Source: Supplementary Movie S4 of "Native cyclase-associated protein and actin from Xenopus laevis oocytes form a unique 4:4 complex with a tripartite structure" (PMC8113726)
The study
The authors purify cyclase-associated protein 1 (XCAP1), an actin-binding protein, together with its bound actin from Xenopus laevis oocyte extracts, and examine single complexes by high-speed atomic force microscopy (HS-AFM).

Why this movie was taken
To see complexes lying on a bare mica surface in buffer A after ADP-bound actin monomers (ADP-G-actin, from rabbit muscle) were added to 100 nM, about 20 min into observation. No cells and no fluorescent labels are present: the image is a height map made by a tapping probe, with a 0–9 nm height scale printed in the frame. Single panel after a title card; field 150 × 150 nm (80 × 80 pixels scanned), 200 ms per frame (5 fps), clock in seconds. Pink arrowheads are the authors' marks for events they scored.

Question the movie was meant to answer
Does the shape or height of any part of the complexes change over time when free ADP-G-actin is present, and if so how?

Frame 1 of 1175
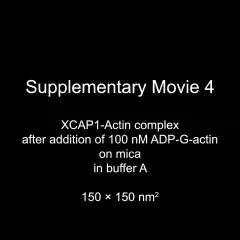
Cyclase-associated protein 1 (CAP1) recycles actin. In other work, its N-terminal half, a coiled-coil oligomerization segment plus helical folded domains (HFD), binds cofilin-bound actin at filament pointed ends and speeds subunit release. Its C-terminal half, the WH2 and CARP domains, takes up the resulting ADP-actin monomers and promotes exchange of ADP for ATP, so the monomers can be used for assembly again. CARP domains pair up, and a CARP dimer holds two ADP-actins, one on each side (PMC5951797). Native XCAP1 carries actin at four to four, although six to six is reported for some other CAPs (PMC12363965). Flexible linkers between the two halves should let the complex adopt many shapes on a surface.

Here XCAP1 from frog oocytes, carrying its own actin, meets 100 nM extra ADP-G-actin. That is well below the level needed for ADP-actin to polymerize, but at or above the 25–100 nM affinity of mouse CAP1's C-terminal half for ADP-actin (PMC5951797). A part that grows taller would more likely reflect monomers docking on XCAP1 than filament growth, and a part that shrinks could reflect their release. Domain rearrangement, or a shift of the complex on the mica, could also change height, so reversibility and step size will matter.

This frame is only the title card, confirming the added ADP-G-actin, bare mica and buffer A. No complex is visible yet, so its starting shape and actin occupancy remain unknown.

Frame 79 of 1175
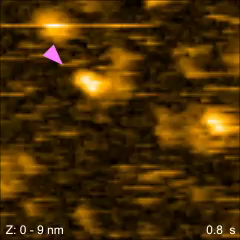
One end of the central XCAP1 complex, the part the authors mark, becomes much taller between one 0.2 s scan and the next, probably because its actin-binding half now holds ADP-actin where the probe can meet it. The complex lies low, mostly 3–5 nm, from 0.2 to 0.6 s. At 0.8 s it has a head above 7 nm, with two closely spaced peaks, while the rest stays low beside it. In a companion movie of XCAP1 without actin the complex stays near 3–3.5 nm, so a head this tall fits actin on a CARP dimer, and the two peaks could be two actins, though this image cannot identify them. Whether the actin has just docked, or a module already loaded has tipped up, is open; a neighbouring protein sliding in over the mica could also look like this.

The complex to its right already carries a similar tall, twin-peaked head joined to low, spread-out material, and it keeps that head throughout. It may show what an actin-loaded complex looks like. The low material changes outline, as flexibly linked domains might. Whether the new head persists or drops again will test the docking idea.

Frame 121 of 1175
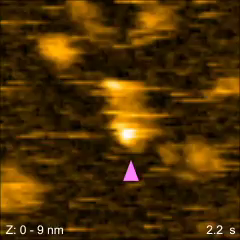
The marked XCAP1 complex does not hold its first head steadily, and then raises a second tall part at its opposite end, as if two actin-binding modules were taking turns. The first head is there at 1.0 s, gone at 1.2 s, back at 1.4 s, caught in only a few scan lines at 1.6 s, and twin-peaked at 1.8 s. At 1.2 s the right-hand complex dims in the same scan while the background is rougher, so that loss may be poor probe contact. At 100 nM, even fast actin binding (about 10 per µM per second, my assumption) would load each site only about once a second, so two actins leaving and being replaced within 0.2 s is unlikely. A loaded head on a flexible linker, tipping or moving during the scan, fits these flickers better.

At 2.0 s the complex stretches, with a head at one end and a low, newly marked end opposite. By 2.2 s the marked end stands near 8 nm, roughly 30 nm from the first head, which still rises to about 6.6 nm. The second module has therefore become tall without the first losing all its height, by docking of ADP-actin or by tipping up.

The right-hand complex regains its head at 1.6 s but is low from 1.8 to 2.2 s, so its head was not stable as it first seemed.

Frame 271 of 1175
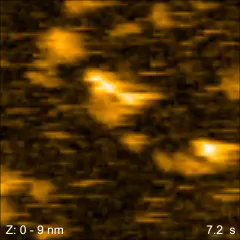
The XCAP1 complex now stands tall at both ends in most scans, as if each of its two suspected actin-binding modules carries actin while a low, flexible core joins them. The heads are side by side at 2.6 and 2.8 s, swing apart along an oblique line by 3.4–3.8 s, and then turn about each other through 6.8 s, usually 16–31 nm apart. That is too far for two actins on one CARP dimer, but suits two modules swinging on linkers from an HFD and coiled-coil core. By 7.2 s the peaks line one edge in an oblique ridge.

One head weakens or disappears in single scans, at 3.0, 4.6 and 6.4 s, and is back in the next. Losses this brief suit a loaded module moving or tipping during the scan better than two actins leaving and being replaced. Docking may have filled the second module just before this stretch, but nothing here separates that from tipping up.

The right-hand complex shows its head again from 2.8 s and keeps it, so its earlier loss was reversible. Between 3.4 and 3.8 s one head of the marked complex comes close to that neighbour's low material, then draws away. A small low body below the complex late in this stretch could be a linked domain or a stray protein.

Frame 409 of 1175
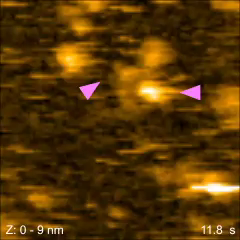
The XCAP1 complex can be tall at both ends, at one, or at neither, as if its two suspected actin-binding modules change state separately. At 7.8 s one end has two peaks about 9 nm apart, plausibly an actin pair, and the other end a single peak about 20 nm away. Two heads stand through 8.4 s. From 8.6 to 9.0 s the far end is low while the first stays tall, although the complex remains extended. Both ends are tall again at 9.4 s, and by 10.2 s outlines are smeared, so parts probably moved during the scan.

A single head is left from 10.6 to 11.2 s. At 11.4 and 11.6 s it is gone and the whole complex is low, while the right-hand complex keeps its head, so the probe still detects tall parts. At 11.8 s a newly marked part of the complex rises from about 3 to 7 nm in one scan; the other arrowhead indicates a part still low. Release followed by docking is more plausible here than in the single-scan flickers, but modules lying flat and tipping up remain possible.

The low, rounded body next to the new head is probably a neighbour, because similar low material lay near that place before the complex slid toward it. The head of the right-hand complex also nearly vanishes at 8.6–8.8 s and returns.

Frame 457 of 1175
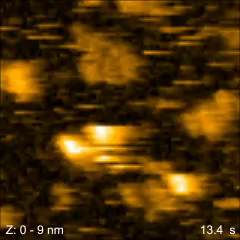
The XCAP1 complex becomes tall at both ends again, and its two ends swing around each other as the whole molecule slides over the mica. The marked end, low at 11.8 s, stands as tall as the other by 12.0 s, about 26 nm apart with lower material between, as if two actin-binding modules flank a flexible core. That rise, complete within one scan, could be ADP-actin docking. Both ends look lower or streaked at 12.2 s and are tall again at 12.4 s, so movement probably explains that dip.

From 12.4 to 13.4 s the ends stay mostly tall, roughly 20–33 nm apart, while their axis turns. The third, streaked peak at 13.4 s may be one module caught twice as it moved.

The low, rounded body near the former head stays behind as the complex moves away from it. It keeps roughly the same distance from other fixed proteins as before the complex approached, so it is probably a separate low neighbour that the complex brushed against, not a piece it released.

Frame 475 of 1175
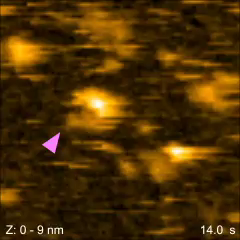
One end of the XCAP1 complex loses its height while the other recovers, so the two suspected actin-binding modules again differ. At 13.6 s the complex has folded into a compact shape, with three tall spots along one edge of a low body. Two of them, about 7 nm apart, could be an actin pair on one CARP dimer, with the third on the other module. By 13.8 s the pair's end is low and the other has also dimmed. At 14.0 s only that other end is tall again, and the low lobe is the one now marked.

The right-hand complex keeps its head, so the probe was not simply missing tall features. Actin release does not depend on the free actin concentration, but losing both within 0.2 s would need them to leave together or in quick succession. A module tipping flat explains it equally well, and the other end's brief dip favours movement for at least part of the change.

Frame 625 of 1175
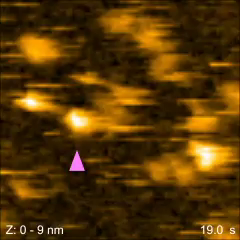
The XCAP1 complex moves from having both ends tall to having none, then flashes a head at one place and later at another. The end that lost height is back to 7.5 nm at 14.2 s, one scan after it was marked low, and two heads, about 20–33 nm apart, stand in most scans through 15.4 s. From 15.6 to 16.2 s mainly one end is tall. At 16.4 and 16.6 s only narrow streaks of it remain, probably because it moved during the scan, and a head is clear again by 16.8–17.6 s.

By 18.0 s the complex is low. A marked head stands for a single scan at 18.2 s, the complex is low from 18.4 to 18.8 s, and at 19.0 s a newly marked head appears about 23 nm from the former one. A head merely swinging across the body should have stayed tall somewhere during those three low scans. One module losing actin and the other gaining it would fit; so would two loaded modules lying flat and tipping up in turn. The one-scan head at 18.2 s is easier to explain by tipping or movement.

A second peak about 32 nm from the marked head at 19.0 s is probably a mobile protein: a tall body stood near the rounded neighbour at 18.8 s, and others appear briefly at 17.2–17.4 s. The right-hand complex stays tall, so its head can persist for seconds.

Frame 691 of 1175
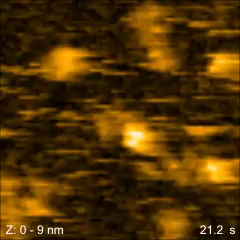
The marked XCAP1 complex loses every tall part, stays low for well over a second, then regains a head, which is the best candidate so far for actin release followed by docking. The head at 19.0 s is gone by 19.2 s, and the complex stays near 4–5 nm in all seven scans through 20.4 s, while the right-hand complex keeps its head.

At 20.0 s a small lobe, probably a module without its actins or lying flat, sits beside a longer low part. The lower end of the complex, marked at 20.4 s, carries a head above 7 nm at 20.6 s and keeps it through 21.2 s after following the field drift, with two close peaks.

A loaded head swinging across the body should have stayed tall somewhere, so swinging alone fits poorly here. A wait of somewhat more than a second suits binding at 100 nM, under my assumed rate. The rise itself, though, takes one scan, and two actins docking within 0.2 s would be unlikely unless they bind cooperatively. A single actin docking first, or a module lying flat and then tipping up, remains possible.

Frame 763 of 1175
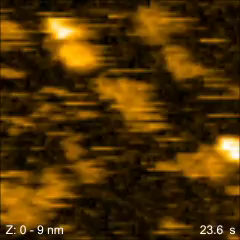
The XCAP1 complex first carries its head to another side of its body, then flickers and loses its height, as expected if a loaded head swings on a linker and later gives up its actins or settles flat. The head stands beside a low lobe from 21.2 to 21.8 s. By 22.0 s, allowing roughly for drift, it is tall on another side of the lobe, so swinging explains this step most simply.

The head then drops to about 5 nm at 22.2 s, is back to 7.6 nm by 22.6 s, and falls again, to 6.3 nm at 22.8 s and below 5 nm at 23.0 s. The complex stays low, near 4–5.5 nm, through 23.6 s, when it lies stretched over roughly 40 nm. The right-hand complex keeps its head, so the probe still detects tall parts. The dip that recovers is probably movement or tipping. The lasting fall could be actins leaving one after another, or the modules settling flat.

Elsewhere, tall bodies appear briefly at 22.6 and 22.8 s, and one stands against a rounded neighbouring body at 23.6 s, where only a faint lobe lay at 23.4 s. Arrival of such a mobile protein explains this more simply than docking of actin there.

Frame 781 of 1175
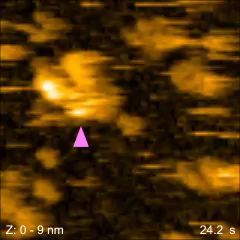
The marked XCAP1 complex regains height at one edge after about a second of lying low, from 23.0 to 24.0 s, so one actin-binding module may have taken up ADP-actin again. A low side lobe is marked at 24.0 s, and by 24.2 s a narrow peak of about 7 nm, caught in only a few scan lines, stands at about the same place. A wait of this length suits docking of actin, but so brief a peak is also what a module tipping up during the scan would give.

A mobile tall body complicates the reading. It moves around the rounded neighbour, from the far side at 23.6 and 23.8 s to the side facing the marked complex at 24.2 s, while the neighbour's own height hardly changes. It could be that neighbour's loaded head on a flexible linker, or a separate protein loosely held there. It now touches or overlaps the marked complex, so the new peak could be that body caught twice as it moved.

The right-hand complex has lost most of its head at 24.2 s, while the mobile body stays tall, so the probe still detects height.

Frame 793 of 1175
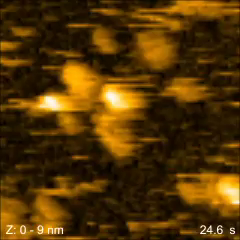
The marked XCAP1 complex now holds a full head, which makes real gain of height at this end more likely than a glancing scan. The narrow peak at 24.2 s becomes two peaks about 8 nm apart at 24.4 s, a spacing that would suit two actins on one CARP dimer. The neighbour's head stays tall roughly 35–40 nm away at both later times, so my suggestion that the new peak was that head caught twice looks wrong.

By 24.6 s the marked head has moved nearly 20 nm, from the side of its low body to the end, while the neighbour's rounded body hardly shifts. A loaded module swinging on a flexible linker explains this best. The initial rise could be ADP-actin docking, though two arrivals within about 0.4 s would be quick at 100 nM, so a loaded module tipping up remains possible.

Farther off, another tall body appears only at 24.4 s, perhaps a passing protein. The right-hand complex regains its head, so that loss was brief.

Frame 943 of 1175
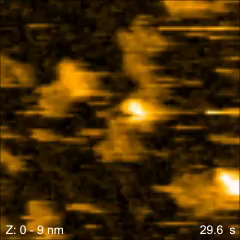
The marked XCAP1 complex loses its head once more, regains it, and then keeps it for over 3 s while it swings around the low body, so a tall head can move without losing height. The head is tall at 24.8 and 25.0 s, missing from the body at 25.2 s, tall at 25.4–25.6 s, and gone at 25.8 and 26.0 s, when the complex is near 4 nm. The low edge marked at 26.0 s stands near 8 nm at 26.2 s. Two actins docking within that scan would be unlikely, so a loaded module tipping up is at least as good an explanation.

From 26.2 to 29.6 s one head is tall in every scan while its place on the body changes. Its two peaks, when resolved, lie about 5–10 nm apart, as might be expected if a CARP dimer holds two actins. No second head of its own is evident, so the other suspected module is either empty or lying flat.

The tall body near the rounded neighbour recedes from it, from about 21 nm at 24.6 s to 31 nm at 24.8 s and 42 nm at the field edge at 25.0 s. It was therefore probably a separate, loosely held molecule, not an actin-loaded head that emptied. The right-hand complex stays tall except near 24.8–25.0 s, when it sits at the field edge. By 29.6 s low material links the marked head toward another low body, through contact or an extended linker.

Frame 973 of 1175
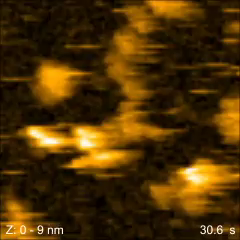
A mobile, tall body comes up to the marked XCAP1 complex, which makes it look as if it displays both of its actin-binding modules. Its own familiar head first swings around the low body, reaching the side by 30.0 s, where a low lobe also extends from the opposite flank. At 30.2 s two tall parts stand about 40 nm apart, which could be two loaded modules.

Arrival explains the extra head better. A twin-peaked body beside the rounded neighbour at 29.8 s, at the field edge at 30.0 s, is missing there when the extra head appears. At 30.4 s a tall, twin-peaked body stands beside that neighbour again, some 60 nm from the complex's head, with no tall part on the low lobe's flank; by 30.6 s it is back, about 26 nm away. One complex would have to stretch unusually far to do this, whereas a weakly held molecule could hop over the mica.

At 30.6 s each of the two heads has paired peaks, as fully loaded CARP dimers might, with a lower, streaked rise beside them that may be the complex's head caught while moving. The visitor could be another actin-loaded CAP, a fragment of one, or another protein. The right-hand complex stays tall.

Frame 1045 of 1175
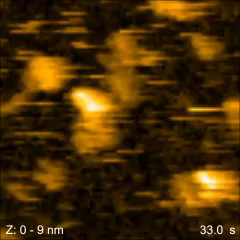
The extra twin-peaked head probably belongs to another molecule, because it travels away from the XCAP1 complex. It hovers 20–28 nm from the complex's head through 31.2 s, then stands nearly 40 nm or more away from 31.4 to 31.8 s, and is at the field edge at 32.2 s. A long, flexible linker too low to detect is still possible.

The complex itself gains a second head while the visitor is leaving. A low lobe on its flank, marked at 32.0 s, is tall by 32.2 s, close beside the first head, and both are still tall at 32.4 s. Because the two persist over two scans, one head caught twice as it moved is unlikely. By 32.6 s one head remains, and low lobes lie roughly where the other had stood.

One module could have docked actin and then one of the two released it. However, two actins arriving within one 0.2 s scan would be unlikely at 100 nM, so a loaded module tipping up and lying flat again looks similar or better. At 33.0 s the remaining head still stands at the end of a low body, and the right-hand complex stays tall.

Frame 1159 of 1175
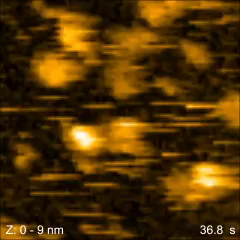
The XCAP1 complex shows its two suspected actin-binding modules changing separately: one end falls and rises several times while the other is tall in nearly every scan. The lower end, marked low at 33.2 s, is tall by 33.4 s beside the existing head, and the two are about 29 nm apart at 33.6 s and both still up at 34.2 s. One then becomes streaked at 34.4 s and low from 34.6 s, leaving a lobe behind. The partner also drops, for one scan only, at 35.0 s, and is back at 35.2 s, while the right-hand complex stays tall.

The low end, marked at 35.4 s, is tall at 35.6 s, about 28 nm from its partner, and each head is twin-peaked, as four bound actins might look. It is low again at 35.8 s, partly up at 36.0 s, tall from 36.2 to 36.6 s, and low at 36.8 s.

A single swinging head explains this poorly, because both ends are tall together so often. The low period from 34.6 to 35.4 s is long enough for ADP-actin release and docking. The quick changes afterwards, each complete within one scan, and the partner's one-scan dip are easier to explain by a loaded module tipping flat and up.

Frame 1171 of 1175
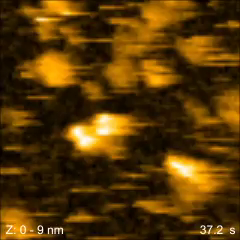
The XCAP1 complex regains its second head within one scan, which is too quick for the usual docking of two actins and favours a loaded module tipping back up. The end that lay as a low, streaked lobe at 36.8 s is tall and twin-peaked at 37.0 s, about 30 nm from its partner, which stays tall. Under my assumed rate, two arrivals in 0.2 s would have only a few percent chance, so at 36.8 s a loaded module was probably lying flat for a moment or moving during the scan.

By 37.2 s the heads are only about 16 nm apart, each with peaks 7–8 nm apart, and low material remains beside them. The heads move closer without losing height, as two actin-loaded CARP dimers on flexible linkers might.

The right-hand complex keeps its head too, but swings it to the opposite side of its low body. Such motion is therefore not peculiar to the marked complex, and height changes alone cannot count actins.

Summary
XCAP1 appears to work as a flexible scaffold: a low body of HFD and coiled-coil domains, linked to two arms that probably are CARP dimers. In other work, a CARP dimer holds two actins (PMC5951797), and later imaging by the same kind of microscopy interprets each arm of the XCAP1–actin complex as a CARP dimer that binds two monomers reversibly (PMC12363965). The paired peaks on many tall heads here fit that.

The marked complex is low until 0.6 s, has one head at 0.8 s, and gains a second at the opposite end at 2.2 s. Both ends are tall in most scans from 2.6 to 8.4 s. It is low throughout at 11.4–11.6 s, tall at both ends in most scans from 12.0 to 15.4 s, and low at 18.4–18.8 s and 19.2–20.4 s, with a head for one scan between. A head returns at 20.6 s and is lost again from 23.0 to 24.0 s. After another short loss at 25.8–26.0 s, one head swings around the body without losing height to 29.6 s. From 33.4 s both ends are often tall, with one falling and rising several times. A complex beside it mostly keeps its head, with brief losses.

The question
Yes. Individual arms switch reversibly between a low state, about 3–5 nm, and a tall state, about 7–8 nm, separately at times, while the complex also changes shape. The rises the authors mark are each complete within one 0.2 s scan. The best evidence for release and docking is the low period at 19.2–20.4 s before a head returns (about frames 631–673). The best evidence for separate arms is one end lying low from 34.6 to 35.4 s and rising at 35.6 s beside a partner that is mostly tall (about frames 1091–1126).

The companion movies help with the cause. Without actin, the complex stays near 3–3.5 nm, so tall arms probably carry actin. With native actin but none added, arms also become tall and low, so reversibility does not by itself require the added ADP-G-actin. One molecule cannot show whether adding it makes the switching more frequent. Release and docking could explain the longer low periods. Single-scan flickers (1.4–1.8 s, 35.0 s, 35.6–37.0 s) favour a loaded arm tipping or moving. A low arm is therefore not always an empty arm.

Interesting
1. One head stays tall in every scan while swinging (26.2–29.6 s), with two peaks 5–10 nm apart when resolved. Two actins may be held on one CARP dimer that moves as a unit. Moderately sure. Test: compare peak spacing and orientation with simulated AFM images of the CARP–actin structure, and image CARP-dimer mutants.

2. Arms go from low to full, often twin-peaked, height within 0.2 s. Loaded arms may tip up, or actins may exchange cooperatively. I favour tipping for the fastest changes, with low to moderate confidence; the affinity of mouse CAP1 for ADP-actin, 25–100 nM (PMC5951797), leaves room for exchange over about a second. Test: vary ADP-actin from zero upward; docking should make low periods shorter as concentration rises, whereas tipping should not. Crosslinking actin to CARP should stop exchange but not tipping.

3. Tall, twin-peaked bodies move about independently: one recedes from a rounded neighbour at 24.6–25.0 s, and another comes and goes beside the complex at 29.8–32.2 s. They may be actin-loaded fragments or separate complexes, since strong adsorption to mica may partly break complexes up (PMC12363965). Low confidence on identity. Test: faster, wider scans of crosslinked complexes, and mass photometry for small actin-loaded species.

